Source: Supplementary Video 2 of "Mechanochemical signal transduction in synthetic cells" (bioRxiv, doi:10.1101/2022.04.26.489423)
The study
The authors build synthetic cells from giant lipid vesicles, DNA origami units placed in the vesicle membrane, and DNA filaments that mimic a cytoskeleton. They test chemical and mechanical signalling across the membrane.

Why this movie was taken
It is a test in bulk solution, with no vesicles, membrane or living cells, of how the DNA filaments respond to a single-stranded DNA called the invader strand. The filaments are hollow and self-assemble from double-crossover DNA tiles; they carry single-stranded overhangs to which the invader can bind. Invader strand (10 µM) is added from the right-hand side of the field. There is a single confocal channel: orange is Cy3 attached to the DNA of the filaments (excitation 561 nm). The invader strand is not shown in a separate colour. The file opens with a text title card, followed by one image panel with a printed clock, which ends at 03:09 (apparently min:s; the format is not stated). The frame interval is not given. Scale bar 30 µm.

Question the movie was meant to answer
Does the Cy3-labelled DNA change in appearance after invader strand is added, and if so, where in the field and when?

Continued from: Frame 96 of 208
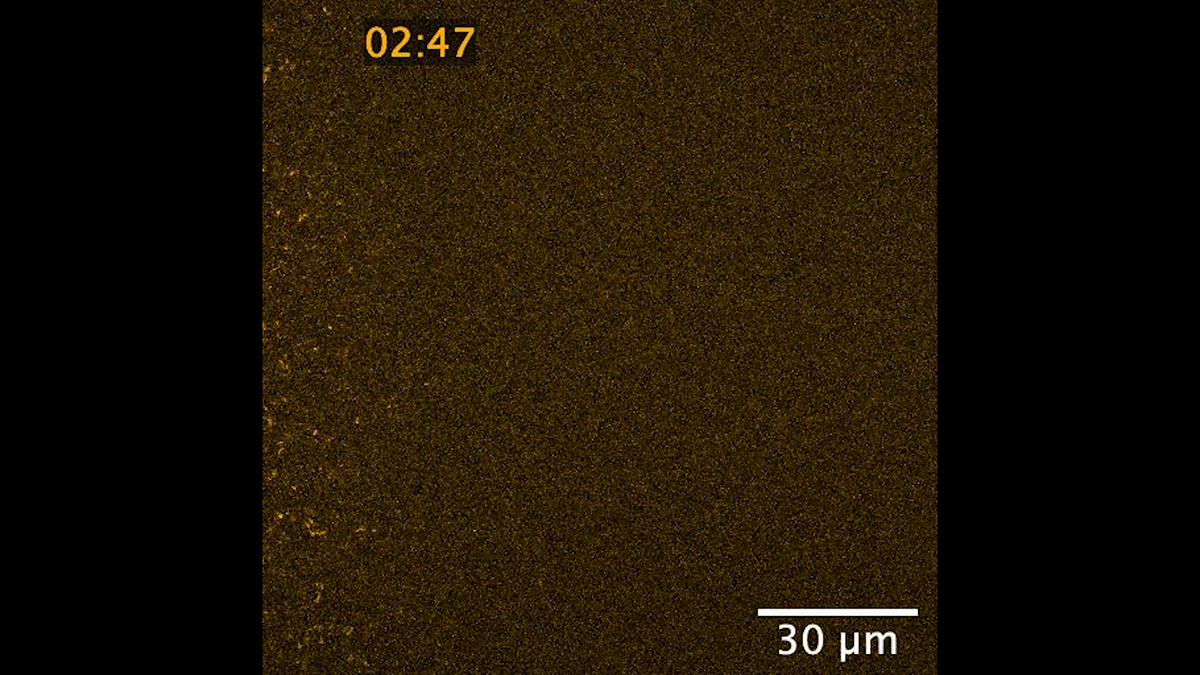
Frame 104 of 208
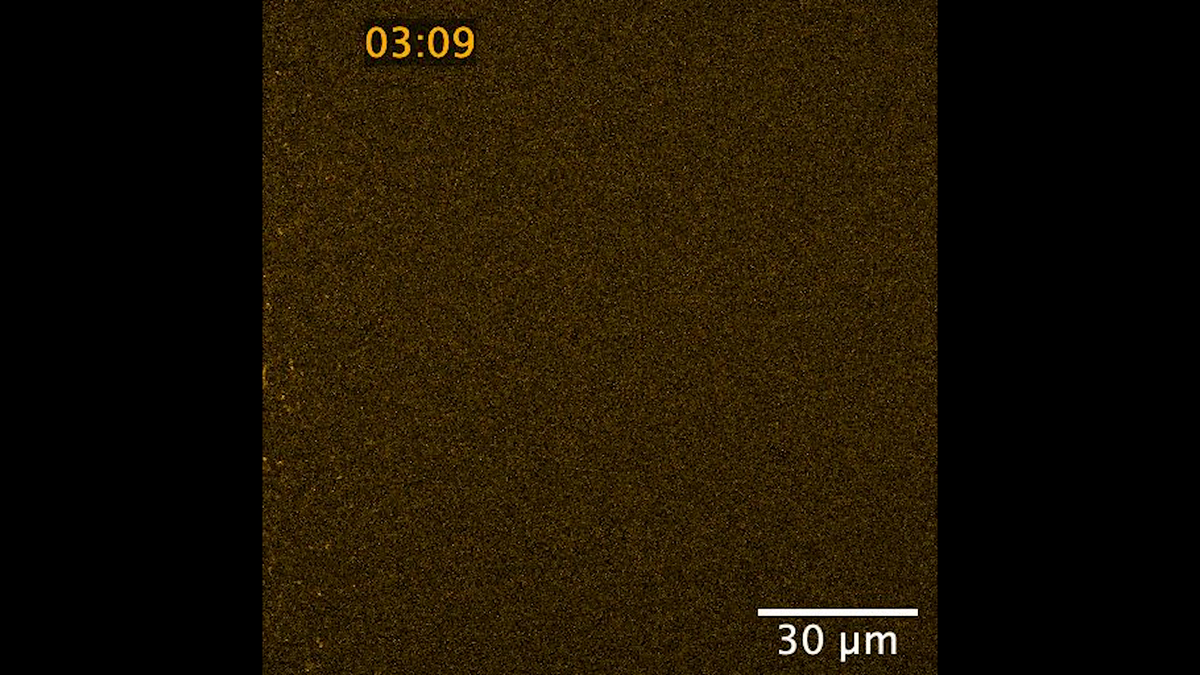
The invader has now dismantled nearly every filament in view. Short, bent pieces still line the side farthest from the source at 02:51. They become fewer and mostly dot-like from 02:54 to 03:06, and at 03:09 only a few dots and one small cluster remain, nearly all within about 15 µm of that edge. Counts vary between images as pieces drift through focus, but no long filaments return.

The Cy3 haze is now almost even across the field, as expected if tiles or strands have been released and have mixed by diffusion. Mean Cy3 signal over the field is only about 7% below its level at 00:52, although nearly all filaments are gone. Fragments too small to resolve could look the same, so complete breakdown into single tiles is not shown.

The clock ends here. Filaments were lost first near the source, before 00:03, then through the middle, and last on the far side. That order, with lasting haze and an early drift of filaments toward the source rather than away from it, favours invader-driven disassembly over bleaching or simple sweeping. Without a buffer-only or non-matching-strand control here, dilution or outflow may have contributed.

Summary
Hollow DNA tubes are held together by many weak contacts between tiles. Invader probably pairs with their single-stranded overhangs and displaces strands that maintain those contacts, so tubes fall apart without enzymes or ATP. In other work on DNA-tile filaments with toeholds, invader at the same 10 µM disassembled them and left evenly spread fluorescence (PMC9359917).

At 00:03 filaments were already nearly absent beside the invader source, sparse in the middle and dense on the far side. Through about 00:48 their ragged edge showed no clear net advance, although the filaments drifted together toward the source at up to about 0.6 µm per second, so some were probably being lost as they arrived. The sparse outer fringe then withdrew, and as the drift faded the dense edge retreated, from 01:06 to 02:13, at roughly 0.5 µm per second. After 02:13 the remaining filaments thinned and shortened throughout their zone. By 02:47 mainly dots and short pieces remained, and by 03:09 almost none, all near the far side.

Cy3 haze persisted where filaments vanished, rose between the last filaments and became nearly even, consistent with DNA released as tiles, strands or unresolved fragments. The strand-level steps are inferred, not seen.

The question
Yes. The Cy3-labelled DNA changes from distinct filaments to a diffuse haze. Filaments are missing first near the source, before 00:03 (frame 33), then lost through the middle from about 00:52 to 02:13 (frames 51 to 83), and last on the far side, by 03:09 (frame 104).

The movie answers where and when clearly for the middle and far side. It answers only partly near the source, because no image precedes addition and the fade-in obscures early frames. It supports invader as the cause through the order of loss, the lasting haze and a drift in the wrong direction for sweeping, but does not prove it: without a buffer-only or non-matching-strand control, dilution or outflow may contribute.

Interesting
1. The filament edge held until about 00:52 although filaments were being carried toward it, then retreated more slowly than a free short strand would probably diffuse. The standstill may have been a balance between filaments arriving and filaments dissolving, with overhangs soaking up invader and setting the pace. Confidence is moderate, since a slow sample shift could mimic flow and the supply is unknown. Varying invader dose and overhang density in still liquid, with a labelled invader, would test this: more overhangs should slow the front.

2. The last filaments failed across a zone tens of micrometres wide between about 02:17 and 02:47. Tubes may tolerate many lost contacts, then collapse together. Confidence is low to moderate, because pieces drift through focus. Tethered filaments imaged by TIRF during uniform invader addition would show whether they shrink from the ends or break internally.

3. Before 01:00 the haze was weaker in the gaps farthest from the source than on the cleared side, but by 02:13 it was about a tenth stronger there, and it then evened out. Local release may briefly outpace spreading, perhaps as slower, unresolved fragments. Confidence is low, because out-of-focus filaments could add to the gaps. Fluorescence correlation spectroscopy or gel analysis at successive times would measure product size.

